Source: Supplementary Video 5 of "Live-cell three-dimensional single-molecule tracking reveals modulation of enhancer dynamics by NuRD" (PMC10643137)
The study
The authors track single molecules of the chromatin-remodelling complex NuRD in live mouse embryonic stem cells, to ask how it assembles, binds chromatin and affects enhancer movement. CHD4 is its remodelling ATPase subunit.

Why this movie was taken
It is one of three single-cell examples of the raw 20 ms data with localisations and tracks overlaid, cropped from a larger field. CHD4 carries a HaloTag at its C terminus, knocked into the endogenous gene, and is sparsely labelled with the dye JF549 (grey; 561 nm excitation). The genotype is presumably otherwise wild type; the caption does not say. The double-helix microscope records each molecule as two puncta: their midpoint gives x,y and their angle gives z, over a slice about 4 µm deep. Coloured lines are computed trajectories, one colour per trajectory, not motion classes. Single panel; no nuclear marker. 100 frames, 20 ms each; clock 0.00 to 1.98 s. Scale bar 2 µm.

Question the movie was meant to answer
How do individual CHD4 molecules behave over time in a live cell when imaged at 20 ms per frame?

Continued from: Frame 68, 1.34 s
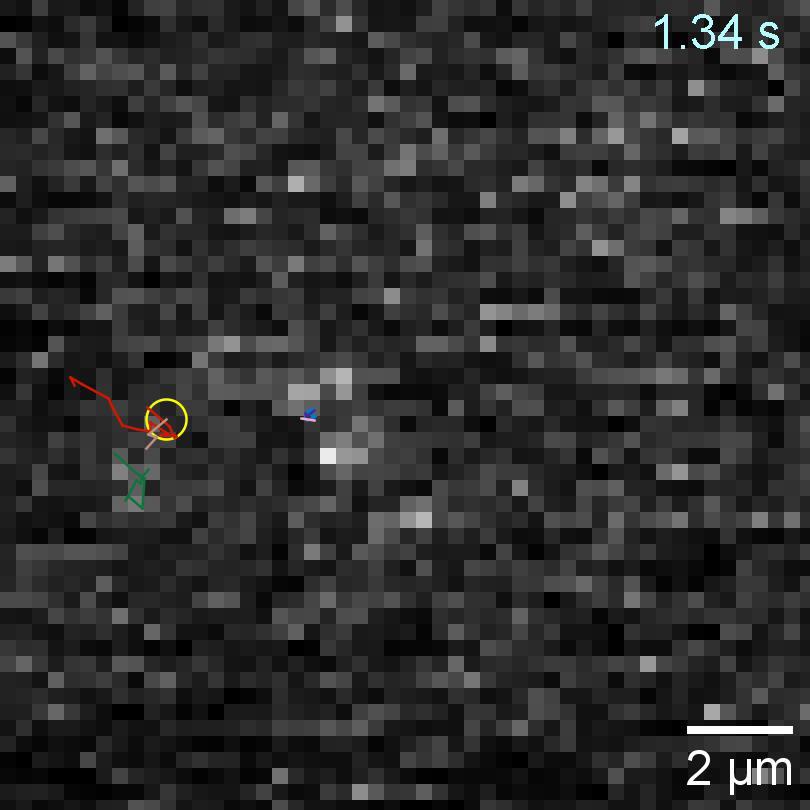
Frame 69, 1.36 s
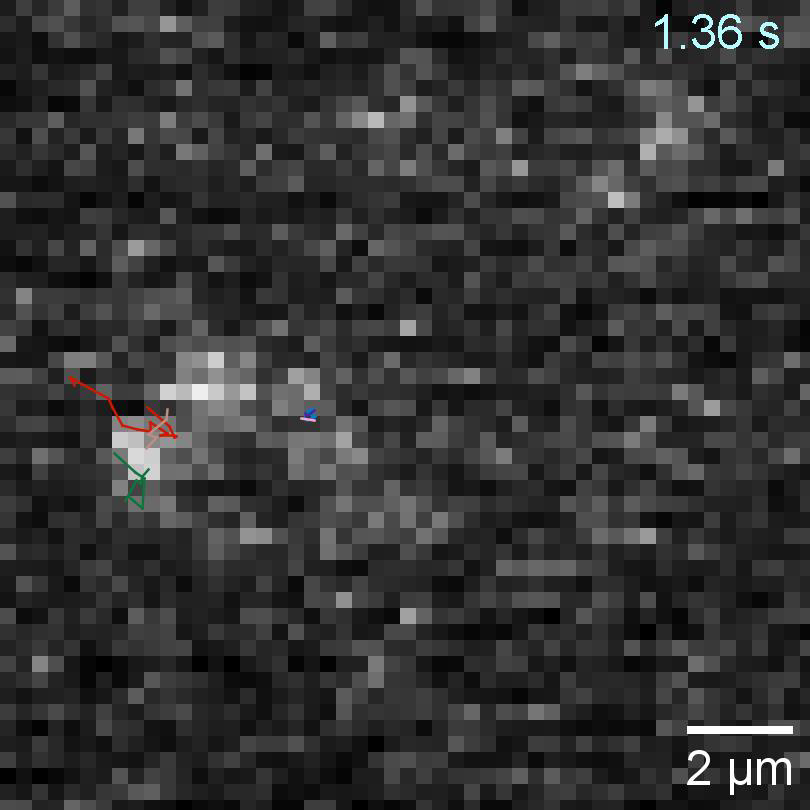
The CHD4 molecule on the left is still in the same small region of the nucleus, and its dye is bright again after one nearly dark exposure at 1.34 s. Both of its puncta brighten together, which fits a brief blink better than a departure and return. Their midpoint has shifted only about 0.2 µm since 1.32 s, as the newly drawn track segment also shows, whereas free diffusion at 1 µm²/s would typically give about 0.4 µm in 40 ms. The molecule may also have slowed enough to concentrate its light; the broad upper punctum could mean movement during the exposure or a second molecule nearby. A brief chromatin contact would fit, but one short step cannot show capture.

The central CHD4 molecule is not localised, though weaker signal still flanks its patch, consistent with continued binding. In the upper right, possible paired signal reappears unlocalised, so its state stays unknown.

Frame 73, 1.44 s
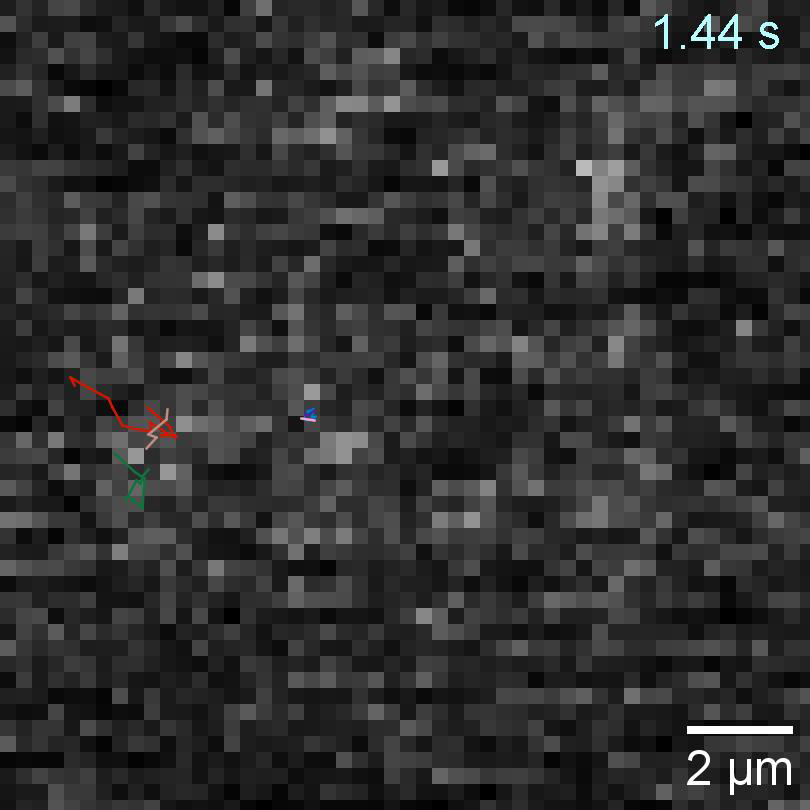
The CHD4 molecule on the left stays in its small nuclear region briefly, then is lost to detection. At 1.38 s it is localised near the end of its track, and its puncta stay within about 0.3 µm until 1.40 s, as a brief chromatin contact would allow. However, its upper punctum weakens and spreads, so the midpoint is uncertain and motion sideways or in depth remains possible. Both are barely visible by 1.42–1.44 s. This signal has faded and returned before, so blinking is as likely as bleaching, release or loss of focus.

The central CHD4 molecule is probably still bound. Its lower punctum brightens and stays put from 1.38 s, and by 1.42–1.44 s a weak partner again brackets its patch. Without a new localisation, this supports, but does not measure, binding to about 1.25 s. The other localisation at 1.38 s, drawn one exposure late, probably pairs the left molecule's bright upper punctum with the central molecule's.

In the upper right, paired signal persists until 1.42 s, favouring a real CHD4 molecule, but its mobility is unresolved.

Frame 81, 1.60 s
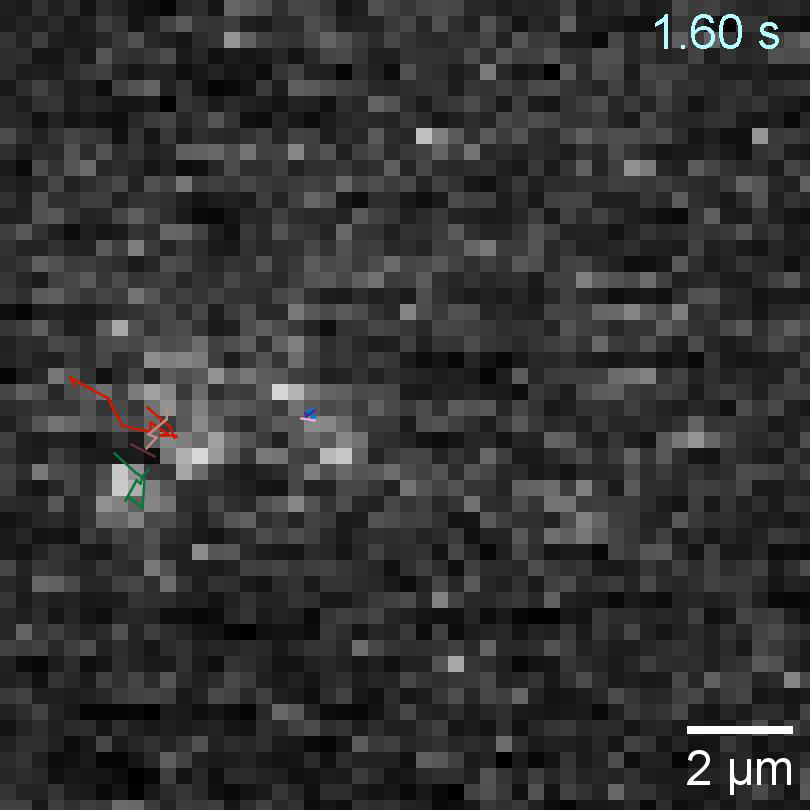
The CHD4 molecule on the left is probably detected again and moving at a diffusive pace, so its loss by 1.44 s was more likely blinking or poor detection than bleaching. Paired puncta return at 1.48 s, nearly vanish, and return clearly at 1.54 s; they dim and broaden by 1.58 s and sharpen by 1.60 s. A new track starts roughly 0.9 µm from the last track's end and spans about 0.5 µm, the distance the puncta midpoint shifts between 1.54 and 1.60 s. Free diffusion at 1 µm²/s would typically give about 0.8 µm over the gap and 0.5 µm in 60 ms. Continued confinement is therefore less likely than before, though brief contacts during the gap would go unseen and another CHD4 could have arrived.

The central CHD4 molecule remains probably bound: paired puncta bracket its old patch at 1.50, 1.54 and 1.60 s, extending apparent binding to about 1.4 s, if it is one molecule.

The upper-right signal fades by 1.50 s, its state unresolved.

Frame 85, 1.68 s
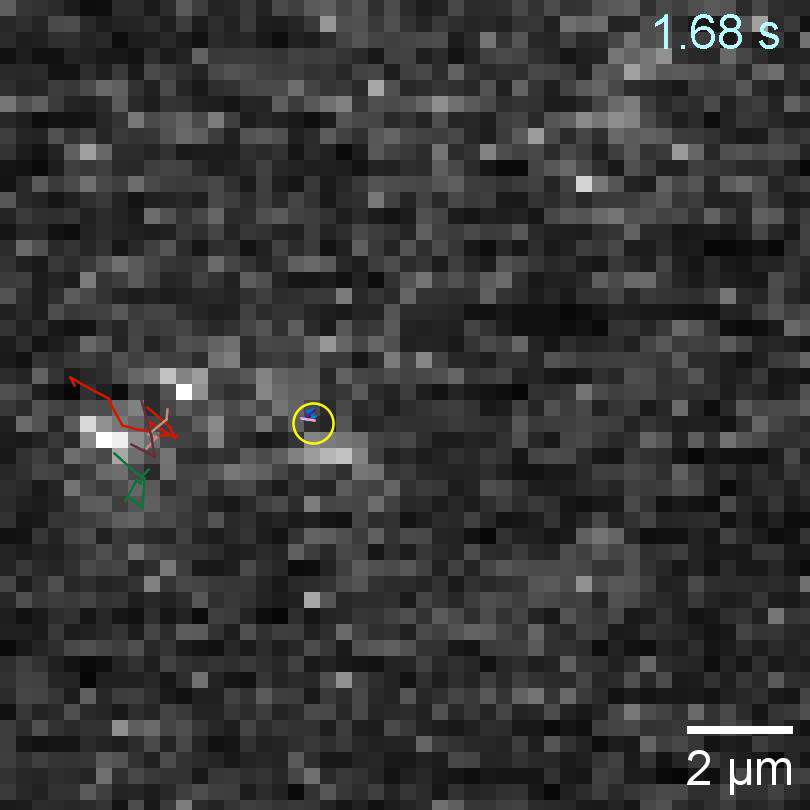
The CHD4 molecule on the left keeps moving through the nucleus at a diffusive pace or faster, so chromatin binding is not supported here. It is localised about 0.4 µm apart at 1.62 and 1.64 s, and both puncta then shift the same way, carrying their midpoint roughly 1.1 µm between 1.60 and 1.68 s. Free diffusion at 1 µm²/s would typically give about 0.6 µm in 80 ms, so this is a long excursion, though the puncta are dim at 1.62–1.64 s. The track's last point, drawn at 1.66 s without a marked localisation, probably runs ahead of its detection and should not be used for timing. The molecule re-enters territory its earlier tracks crossed, which a random walk can do without chromatin capture.

The central CHD4 molecule is localised at 1.68 s about 0.2 µm from its old patch. This measured position extends apparent binding to about 1.5 s, if it is one molecule.

Faint upper-right signal reappears but remains unlocalised.

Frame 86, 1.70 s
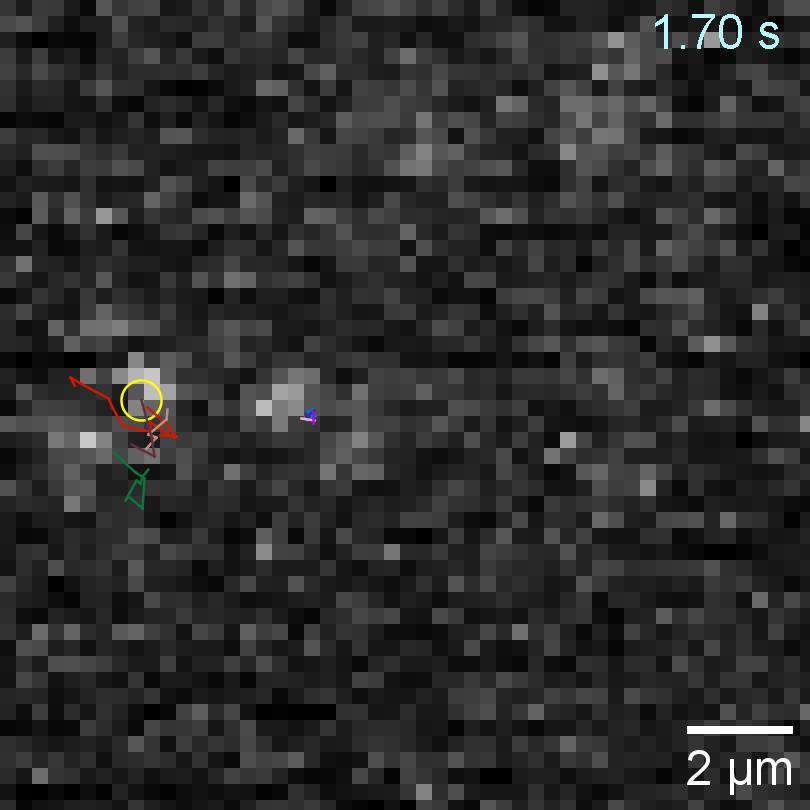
The CHD4 molecule on the left still appears to be diffusing. Both of its puncta move the same way in 20 ms, shifting their midpoint by roughly 0.5 µm where free diffusion at 1 µm²/s would typically give about 0.3 µm. They are dim and broad, perhaps because the molecule moved during the exposure, so this step is uncertain. The marked localisation lies beside the upper punctum only because it trails the image by one exposure: it fits the midpoint of the bright pair at 1.68 s, and it confirms a displacement of about 1.1 µm in 80 ms, too far for chromatin motion alone.

The central CHD4 molecule remains probably bound. Its upper punctum brightens, a weaker partner still brackets the old patch, and a new track of about 0.2 µm is drawn there, although no localisation is marked in this frame. A shift that size could be diffusive; the evidence for binding is the repeated return to this patch.

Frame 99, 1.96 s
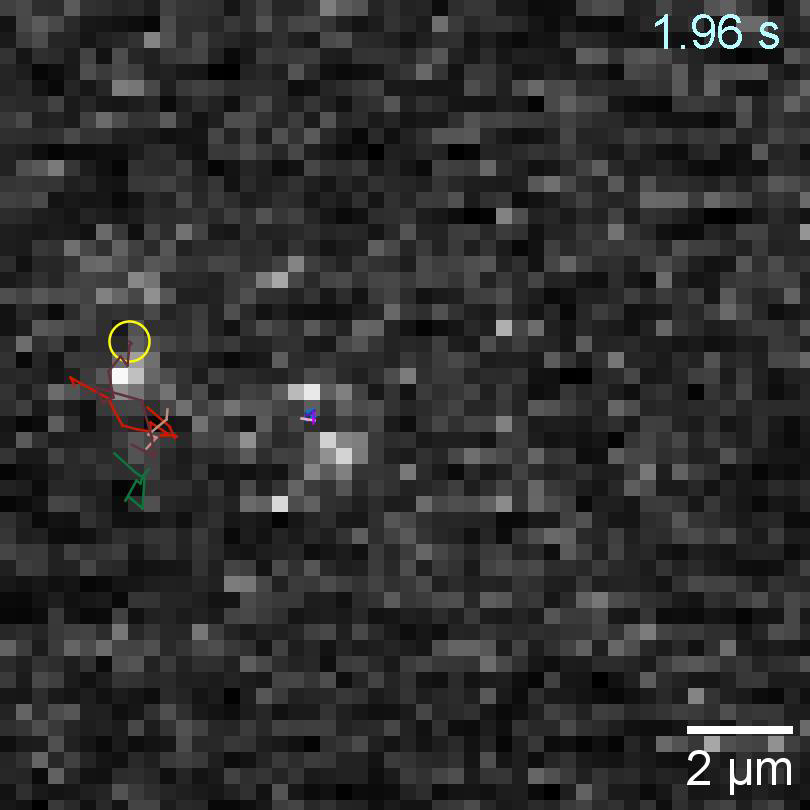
The CHD4 molecule on the left is still exploring the nucleus, now with stronger evidence because both puncta are bright for most of the interval. It first moves about 0.8–0.9 µm between its 1.70 and 1.74 s localisations, a long step for 40 ms, in which free diffusion at 1 µm²/s would typically give 0.4 µm; its puncta show a similar shift. It then moves about 1.3 µm from 1.78 to 1.96 s, where free diffusion would typically give about 0.85 µm, too far for a chromatin-bound molecule. The pair also turns toward upright, suggesting movement in depth. Its pace eases after 1.88 s, to about 0.3 µm in 80 ms, and the last three localisations lie within about 0.1 µm, which could be a brief chromatin contact but is also ordinary for a random walk.

The central CHD4 molecule is localised once more at 1.72 s, about 0.2 µm from its 1.68 s position, and still has paired puncta around its old patch to 1.96 s. Apparent binding reaches about 1.8 s, if it is one molecule, a lower limit set by the movie's length.

The upper-right signal fades by 1.88 s, its state unresolved.

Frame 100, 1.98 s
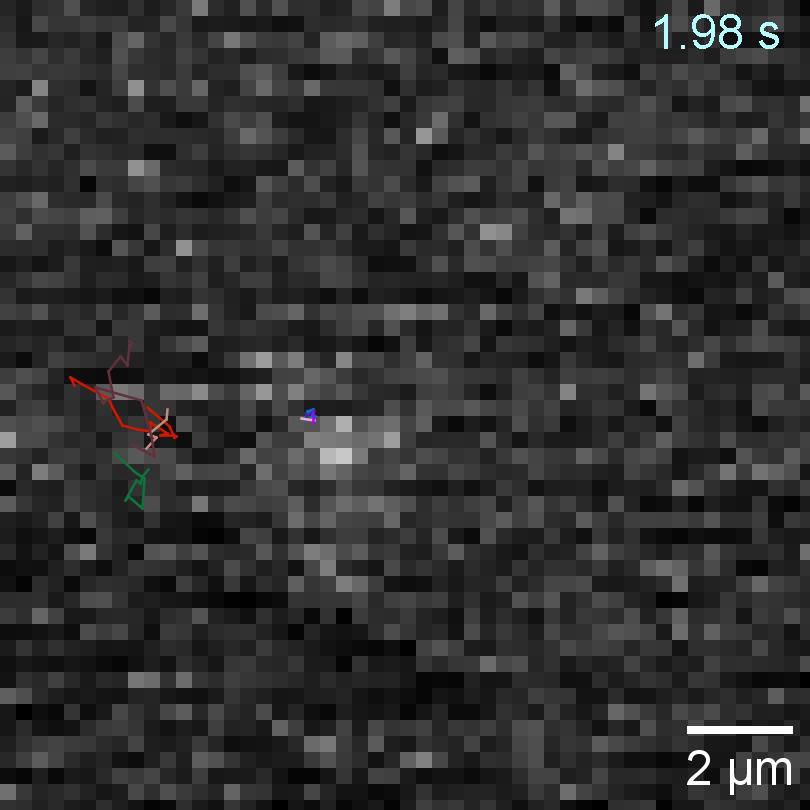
The CHD4 molecule on the left goes dark: its puncta are about a third dimmer at 1.96 s than just before, the upper one more so, and both are gone at 1.98 s. A dye that blinked or bleached partway through the 1.96 s exposure would give this sequence. Free diffusion at 1 µm²/s gives only about 0.2 µm in depth per exposure, so leaving the 4 µm slice this quickly would require the molecule to be already near its edge. The loss therefore says nothing about binding or release, and the movie ends before any return could be seen.

The central CHD4 molecule is probably still on chromatin: its lower punctum stays within about 0.2 µm and, though the upper partner is weak, the pair remains detectable. Averaged over successive 0.2 s periods, its position has stayed within about 0.1 µm for the whole movie, with little turning of the pair and so little change in depth.

Over 2 s, this nucleus thus appears to hold one CHD4 molecule that mostly diffuses and one that remains at a chromatin site, if each is a single molecule. Whether either is assembled into NuRD remains unknown.

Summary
CHD4, NuRD's ATPase motor, is expected to alternate between diffusing through the nucleoplasm and binding chromatin. Over 2 s, this cell probably shows one copy in each state, though gaps between tracks mean that each "molecule" is an inference.

The central CHD4 is probably chromatin-bound. It is localised repeatedly from 0.18 to 1.72 s within a patch of about 0.35 by 0.25 µm, and its paired puncta stay in place from the first frame to the last, with little turning and so little change in depth. Its displacement does not grow with time: about 0.17 µm whether over 0.04 or 1.2 s, where free diffusion at 1 µm²/s would typically give 0.4 and 2.2 µm.

The left CHD4 mainly diffuses. It moves about 2.1 µm between 0.34 and 0.50 s and 1.3 µm between 1.78 and 1.96 s. Slower stretches around 0.50–0.60, 0.92–0.98 and 1.34–1.40 s could be brief chromatin contacts, confinement or chance. It dims at 1.96 s and is gone at 1.98 s, probably by blinking or bleaching.

An upper-right signal flickers without forming a track, so its state is unknown.

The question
The movie answers this partly. At 20 ms per frame, individual CHD4 molecules appear to behave in two ways within one nucleus: one remains in a small patch, as chromatin binding predicts, while another travels too far to be bound. The mobile state is clearest at 0.32–0.50 s and 1.78–1.96 s, where paired puncta move with the track. The bound state is supported by localisations at 0.18, 0.26–0.44, 0.52, 0.62–0.68, 0.78, 0.94–0.98, 1.08, 1.30, 1.68 and 1.72 s. Drawn positions trail the image by one exposure and tracks are drawn ahead across missed frames, so timing comes from the puncta.

Two states agree with earlier tracking of CHD4 in mouse embryonic stem cells, where about half the molecules were slow, moving like histone H2B, and the rest diffused at about 0.65 µm²/s (PMC4942838). The movie does not clearly show a molecule switching state, and missed detections prevent residence-time measurement beyond a lower limit of nearly 2 s. Two or three molecules cannot give bound fractions or diffusion coefficients, and nothing identifies which CHD4 is within NuRD.

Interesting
The left CHD4 covers about 2.1 µm in 160 ms, a run that a free walk at 1 µm²/s would contain only about 2% of the time and one at 0.65 µm²/s almost never. It may at times diffuse faster than the published average, perhaps as a smaller assembly; in MBD3-null cells mobile CHD4 does move faster, though only at 0.80 µm²/s (PMC4942838). Confidence is low, because this is one run in one molecule. Many tracks, with and without MBD3, would test it.

The same molecule slows repeatedly without clear capture, perhaps sampling nucleosomes transiently. Confidence is low: free walks at 0.65–1 µm²/s often contain stretches as slow, and it covers no smaller an area than such walks do, so trapping is not needed. Brighter dyes, state-switching analysis and CHD4 mutants with weakened chromatin binding could test it.

The central CHD4 shifts by about 0.1–0.2 µm while apparently bound. Because the shift is no larger after a second than after 40 ms, localisation error and fast, confined chromatin motion must account for most of it; confidence is moderate. Fixed cells would measure the error, and a nearby labelled locus would show whether CHD4 moves with chromatin.

